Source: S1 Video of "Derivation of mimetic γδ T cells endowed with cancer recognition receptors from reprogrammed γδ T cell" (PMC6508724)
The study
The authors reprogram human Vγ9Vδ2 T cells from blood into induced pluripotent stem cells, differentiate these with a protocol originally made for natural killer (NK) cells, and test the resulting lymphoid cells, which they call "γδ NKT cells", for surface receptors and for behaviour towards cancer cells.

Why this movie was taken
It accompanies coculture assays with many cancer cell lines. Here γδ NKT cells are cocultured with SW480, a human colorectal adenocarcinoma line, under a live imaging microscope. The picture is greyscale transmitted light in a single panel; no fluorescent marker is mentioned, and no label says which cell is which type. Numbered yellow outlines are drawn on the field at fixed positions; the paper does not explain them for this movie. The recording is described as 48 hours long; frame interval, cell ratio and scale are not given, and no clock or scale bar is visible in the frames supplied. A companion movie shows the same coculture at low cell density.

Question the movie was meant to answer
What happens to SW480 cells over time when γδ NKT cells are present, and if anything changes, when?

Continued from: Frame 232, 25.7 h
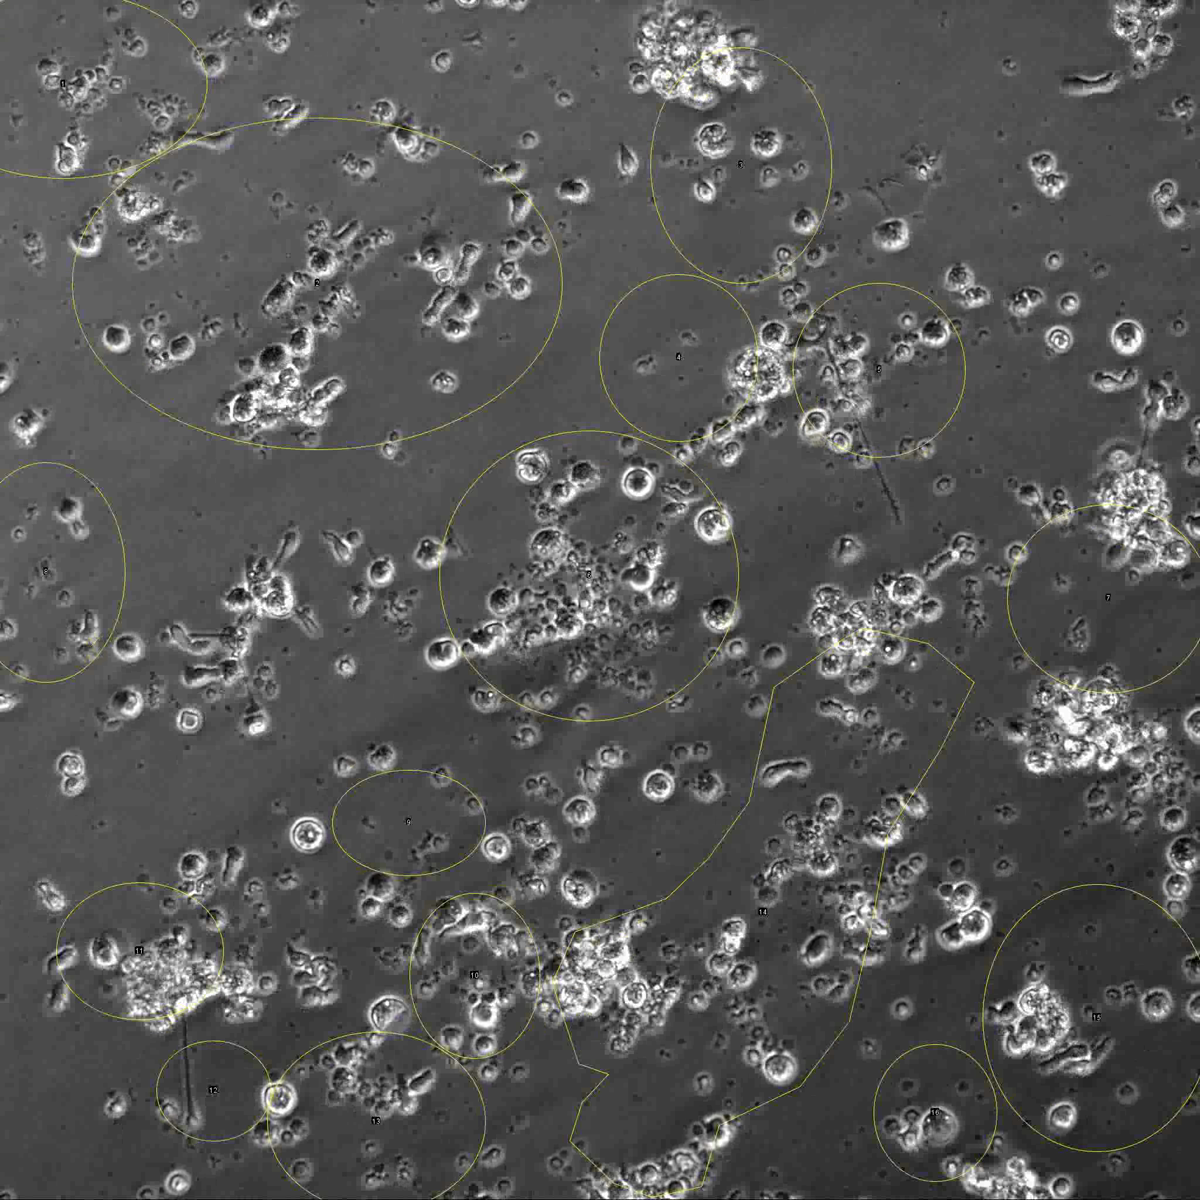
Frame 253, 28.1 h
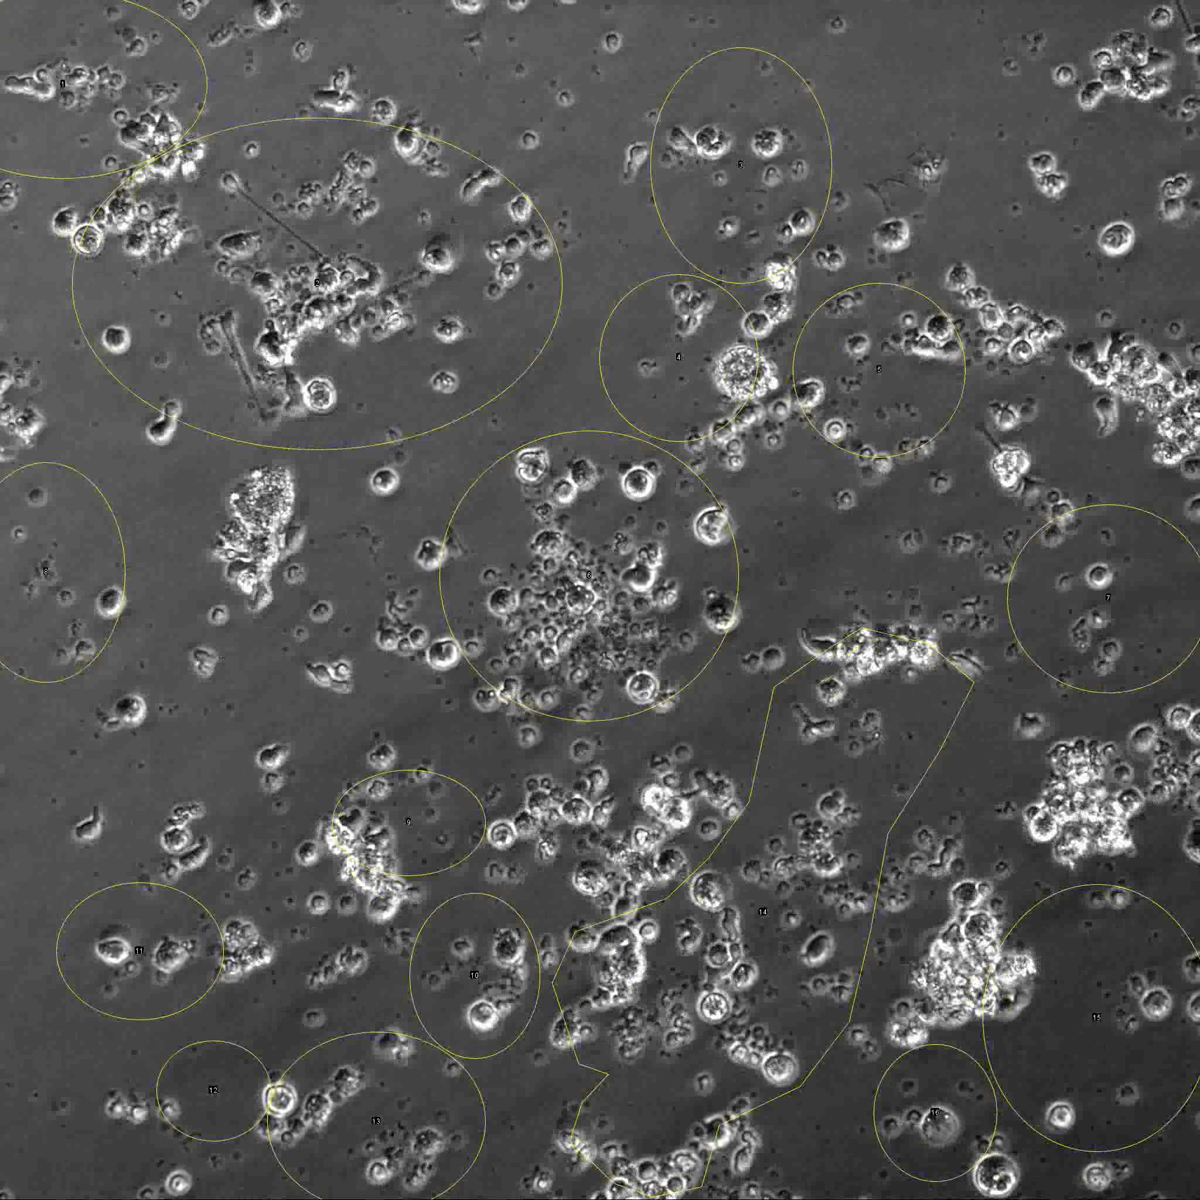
The aggregates keep merging, travelling and reversing, sweeping up cells that do not move by themselves. In the lower-right island, two clusters meet after 26.1 h and by 26.5 h form one large mass. This then moves out through the island's left border, and by 28.1 h it has reached a round-cell group that barely shifted until 27.6 h. Active γδ NKT cells probably provide traction while adhesion collects passive cells, but contact here does not show killing.

The aggregate in the lower-left island leaves it by 26.1 h and, after one reversal, probably the same mass stands left of the central island at 28.1 h. Beside the upper small islands, the big granular sphere seen since the start stays put and is laid bare as the cells attached to it leave. It keeps its round shape without them, so it is probably one giant cell or a tightly bound body, and cargo rather than a mover.

Crawling cells in the large upper-left island scatter around 27.3 h, then regroup. The central carpet and its large round cells persist, and no SW480 island re-spreads.

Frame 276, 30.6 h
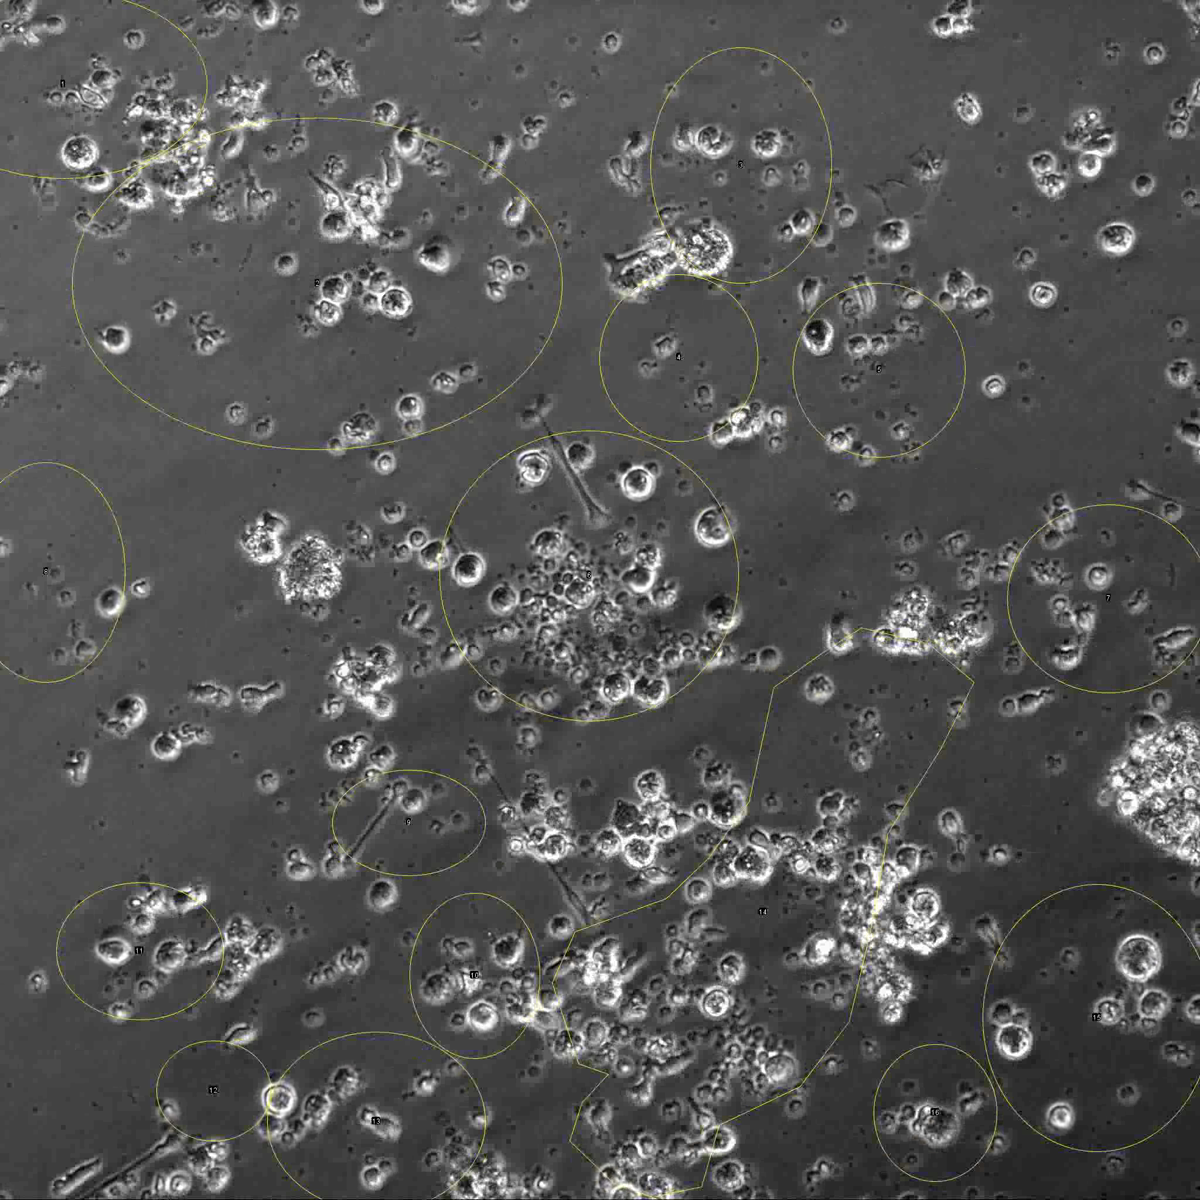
The clusters now show that their adhesion can be broken and remade within an hour. At the lower-right island, the travelling mass and the aggregate above it fuse by 28.5 h, then stretch and part by 29.1 h. One part moves left and rounds up by 29.7 h before loosening into a ragged chain at 30.6 h; the other compacts near the right edge. Probable γδ NKT cells pulling in different directions, against reversible adhesion, would explain this. A large round cell appears at the mass's edge during fusion and stays behind, so clusters shed passive cells as well as collect them.

The granular sphere beside the upper small islands, still for many hours, shifts abruptly after 30.2 h and by 30.6 h lies against a group of elongated cells, which probably dragged it.

The large upper-left island empties as crawlers regroup at its border. More straight shafts appear by 30.6 h, of unresolved origin. The central carpet persists, and no SW480 island re-spreads.

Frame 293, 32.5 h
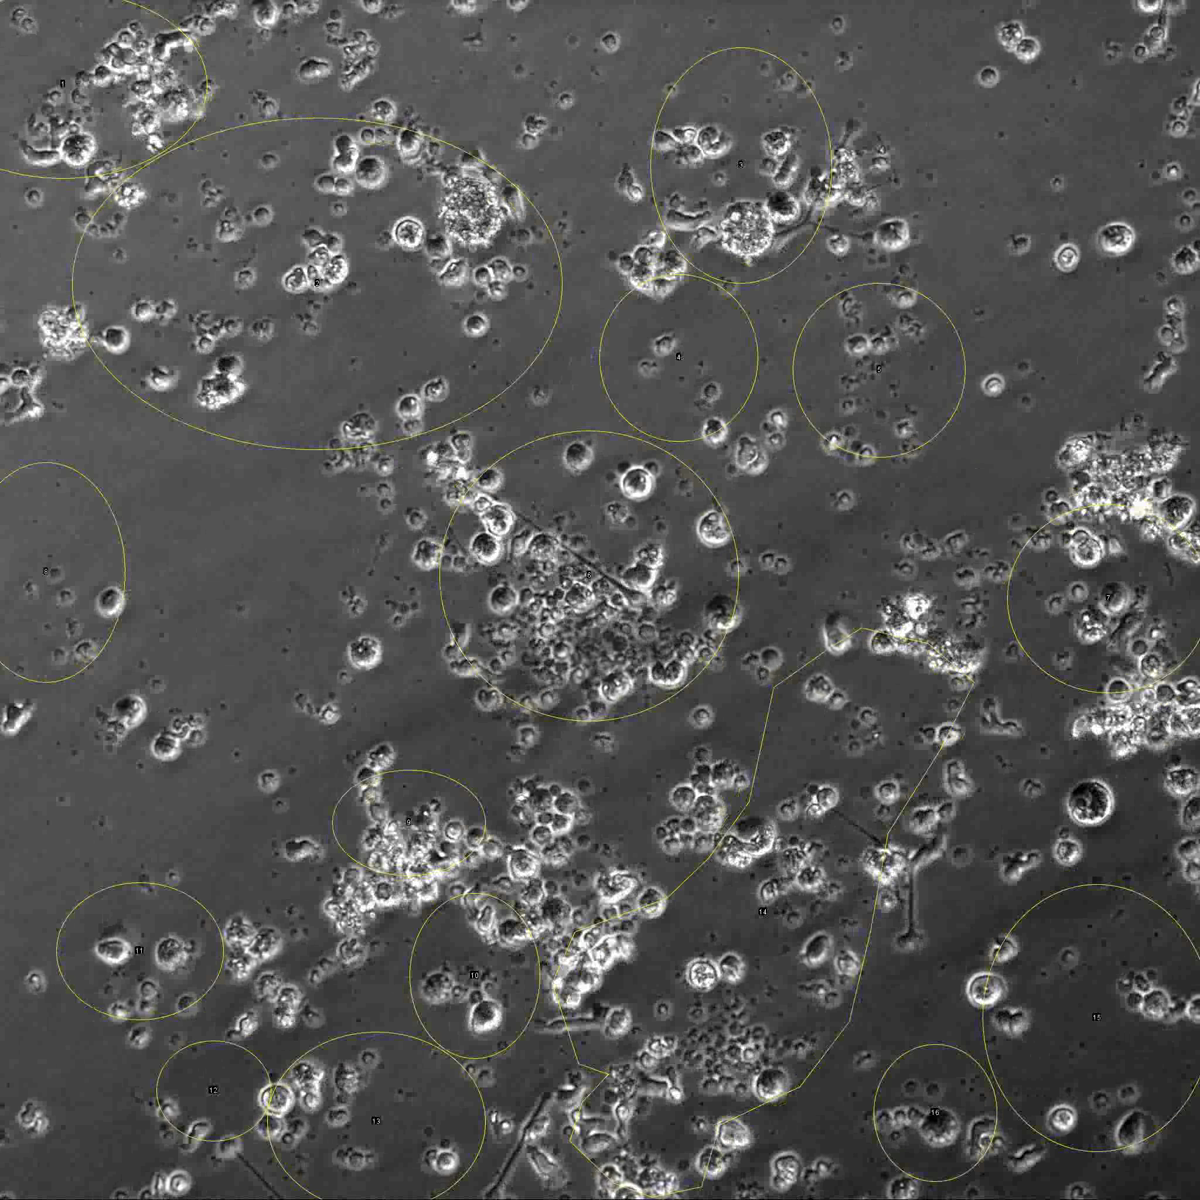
The clusters now exchange partners within tens of minutes, and touching does not commit them to merging. The mass at the right border of the large lower island holds until about 31.3 h, then pulls free. It meets the right-edge aggregate around 31.6 h, parts from it, and reaches the clump at the lower island's upper border by 31.9 h. By 32.2 h the likely same mass is at the far-right island, while that clump remains almost unchanged. Probable γδ NKT cells supply traction, with adhesion between clusters weaker than within the anchored clump.

A small group stays at the departure point, and straight shafts radiate from it from about 31.9 h. Their appearance after the mass leaves favours stretched tethers, though growing cell processes are possible.

A large round cell, still until 31.9 h, shifts abruptly upward, so immobility did not mean firm attachment. The central carpet persists, and no SW480 island re-spreads.

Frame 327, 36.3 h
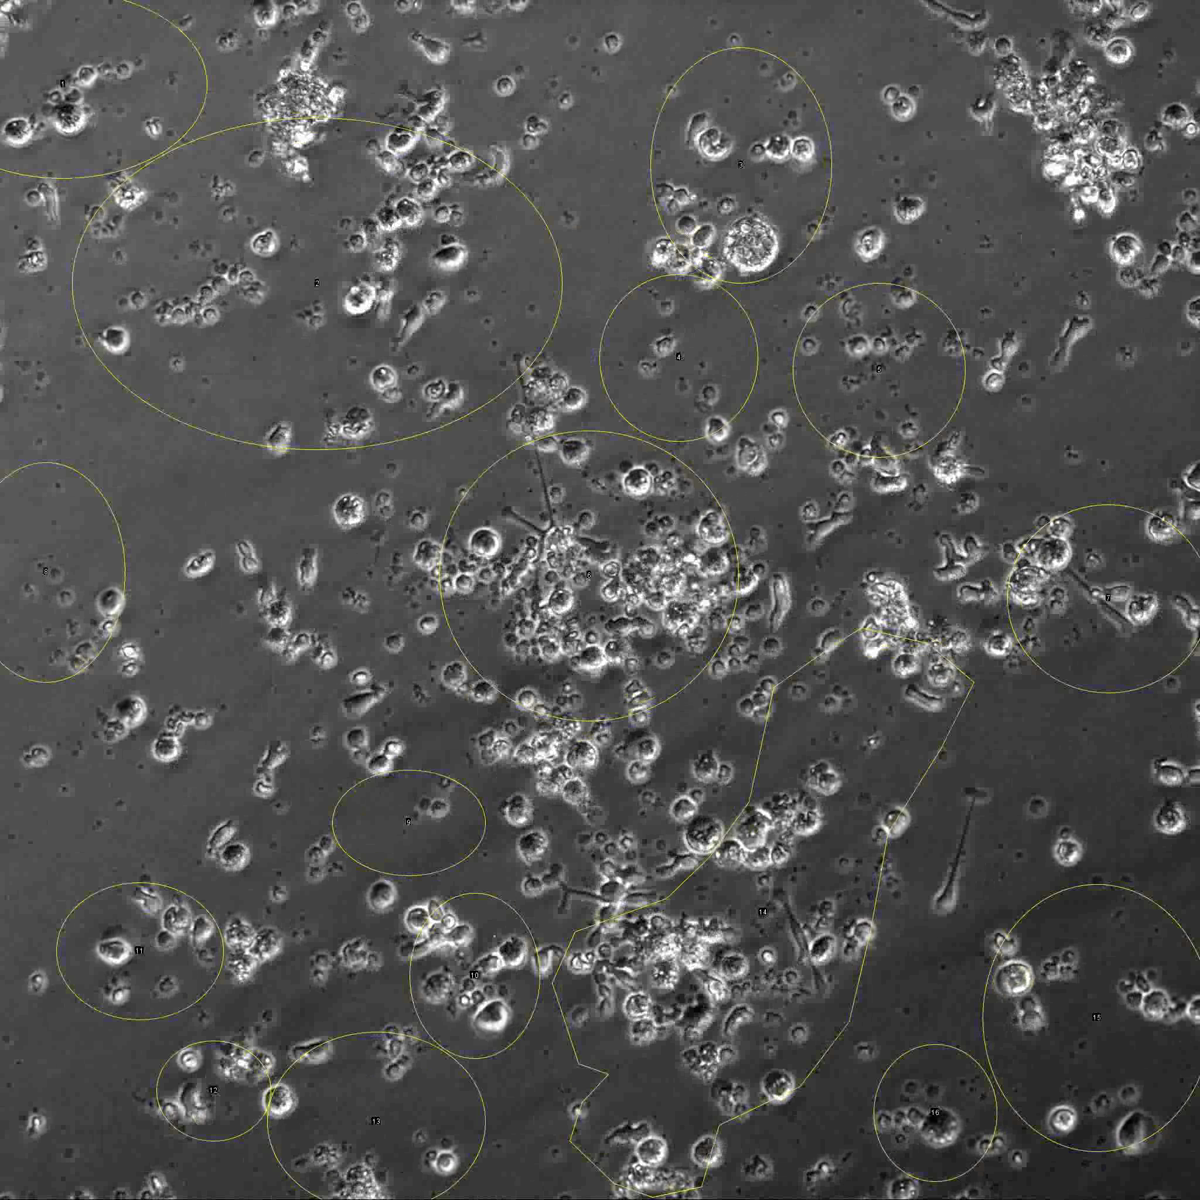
The roaming clusters finally reach the central granular carpet and mobilise it, so my view of it as persistent, probably inert remains needs correcting: it was loose material that had not been pulled. A bright mass gathers over its lower part at 33.2 h, shifts past the island's lower-left border by 34.4 h and exposes bare dish. Granular material then gathers inside again by 35.1 h, reaches the lower border at 35.6 h and lies spread across the island by 36.3 h. Large round cells above barely move, so probable γδ NKT cell traction explains this better than bulk flow. This is redistribution, not demonstrated digestion.

Clusters elsewhere also exchange cells. A chain joins the anchored and far-right clumps by 33.7 h and breaks by 34.4 h; the latter probably travels to the top right after 35.6 h. The granular sphere stays nearly still while its elongated neighbours leave, consistent with cargo lacking its own traction.

No SW480 island re-spreads.

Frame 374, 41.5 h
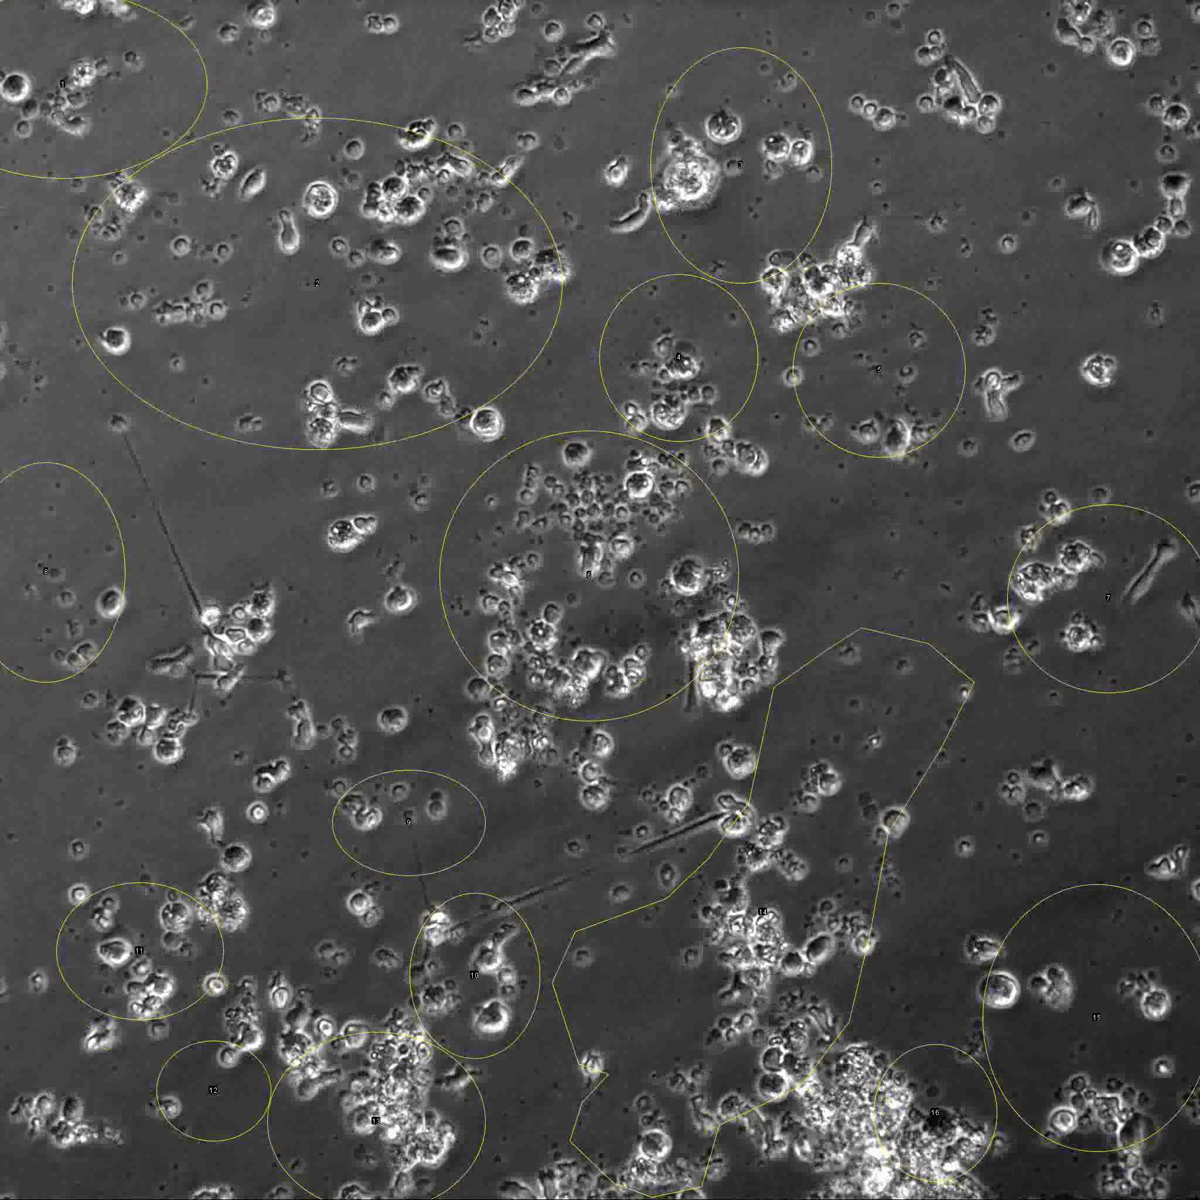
The central carpet now leaves its island as a cohesive mass, confirming that it was loose, movable material. It condenses by 37.2 h, crosses the lower border by 38.1 h, and by 39.0 h two masses lie beyond it, probably by splitting. One likely continues downward by 39.8 h. Meanwhile the clump anchored at the large lower island's upper border leaves, probably moving upward. These opposing paths, past round cells that barely shift, favour local traction by probable γδ NKT cells over bulk flow.

By 40.6–41.5 h the largest aggregates sit at the bottom edge, perhaps partly from outside the view, so the emptied centre reflects transport, not proven digestion. Small round bodies remain there.

A thick shaft at 40.6 h is probably the one that by 41.5 h spans two separate clumps with a thin, faint middle, as a stretched tether would. The granular sphere is displaced after 40.6 h, with an elongated cell against it, consistent with towed cargo. No SW480 island re-spreads.

